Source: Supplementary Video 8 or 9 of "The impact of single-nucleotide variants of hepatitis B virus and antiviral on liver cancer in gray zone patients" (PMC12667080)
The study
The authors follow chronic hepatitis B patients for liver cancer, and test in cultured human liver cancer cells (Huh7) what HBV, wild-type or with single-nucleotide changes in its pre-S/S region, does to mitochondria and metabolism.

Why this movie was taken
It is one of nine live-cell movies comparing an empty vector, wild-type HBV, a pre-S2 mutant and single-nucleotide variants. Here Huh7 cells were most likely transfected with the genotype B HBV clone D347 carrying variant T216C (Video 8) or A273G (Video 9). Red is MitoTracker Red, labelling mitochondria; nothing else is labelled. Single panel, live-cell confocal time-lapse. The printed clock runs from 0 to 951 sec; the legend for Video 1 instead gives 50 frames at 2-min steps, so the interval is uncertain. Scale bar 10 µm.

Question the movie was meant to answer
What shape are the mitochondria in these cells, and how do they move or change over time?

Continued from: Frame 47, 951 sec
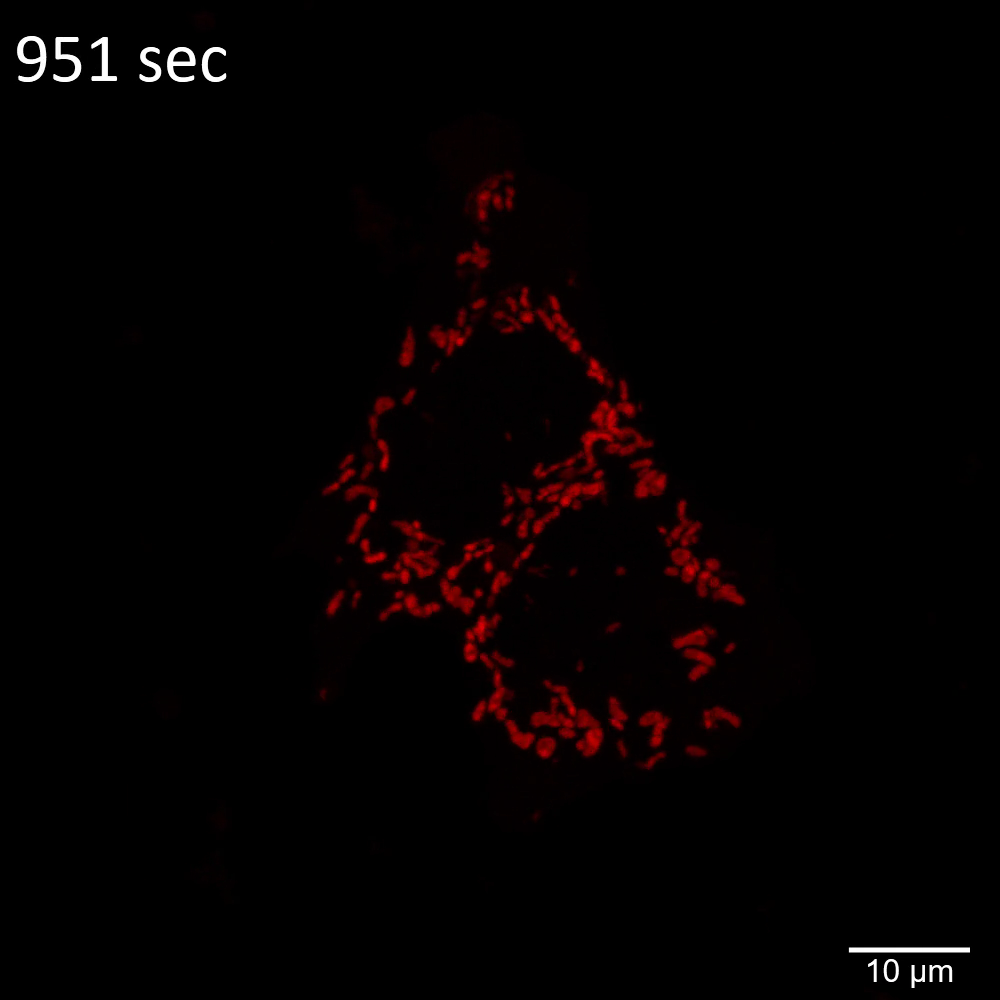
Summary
Mitochondria in these Huh7 cells hold a short-rod state while individual organelles keep changing. At 0 sec most are separate rods of about 1-4 µm (median near 2 µm, little changed at the end) around two presumed nuclei, with some aligned toward a possible microtubule-organizing centre between them. Arched threads near the lower nucleus appeared by 200 sec and were short rods again by 300 sec. Between the nuclei, a strand present from the start linked end to end with a rod by 350 sec into a line about 7 µm long; it broke by 500 sec, was beaded but nearly continuous again at 600 sec, and had broken once more by 700-750 sec. A C-shaped group formed by 500 sec and separated by 650-700 sec, and a ring opened into a hook after about 650 sec. Motors pulling on membranes, recoil, contact, and fusion or division could produce this turnover. Two changes lasted: mitochondria spread along the lower nucleus's inner flank, and one outer-flank rod rounded into a pale-centred globe near 350 sec. The field drifts by about 2 µm, debris included, so small long-term displacements are not all transport. Signal fell smoothly by about 23% by 951 sec, probably mostly bleaching; MitoTracker Red is usually retained after depolarization (PMC11083894), so potential was not followed.

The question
The movie answers the question partly. Shape is clear within the imaged section: mostly short rods at 0, 300, 600, 750 and 951 sec, with fewer hooks, rings and beaded chains and no joined network. Behaviour is also clear in outline: local bending, occasional travel, and reversible stretching and association, best seen from 200-300, 450-600 and 600-750 sec. There is no progressive fragmentation or elongation. The movie does not separate fusion from contact, or division from recoil. It holds 20 distinct time points, 50 sec apart by the clock, so faster events are missed; if the legend's 2-minute steps apply, everything was 2.4-fold slower. Wild-type HBV has been reported to fragment mitochondria in Huh7 cells (PMC3855539). Three other movies of this study, one field each and probably including the vector control, also show mainly short pieces, so short rods alone do not single out this variant. Attributing anything to T216C or A273G needs matched vector and wild-type cells in number.

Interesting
1. Two pale-centred round mitochondria behave unlike the ring that reopened. One near the lower cell edge can be followed throughout, dimming at 50-150 sec as if it tilted or left focus. Another, on the outer flank, was a rod until 300 sec and a globe from 350 sec onward. They could be swollen, curled or locally depolarized; uncoupled mitochondria elsewhere round up in this way (PMC5762872). I am fairly sure they persist, unsure what they are. Z-stacks with matrix and outer-membrane markers, TMRM, or correlative electron microscopy would tell.

2. Small dim spots inside both nuclear regions keep nearly the same arrangement from 0 to 951 sec, and a dim disc about 2 µm across stays where the inter-nuclear mitochondria converge. The spots could be mitochondria in nuclear folds or against the nucleus, or non-mitochondrial dye binding; the disc could be a vesicle or an out-of-focus organelle. Their stability is fairly clear, their identity unknown. Lamin, centrosome and lysosome labels with z-stacks would test this.

3. Mitochondria fill a gap along the lower nucleus's inner flank between 300 and 600 sec, more than doubling the area they cover there, while the neighbouring crowd thins. The band largely remains at 951 sec, outlasting the threads. This could reflect a new microtubule route or changing cell thickness. Confidence is moderate. Tubulin and membrane imaging, with nocodazole treatment, would separate these.

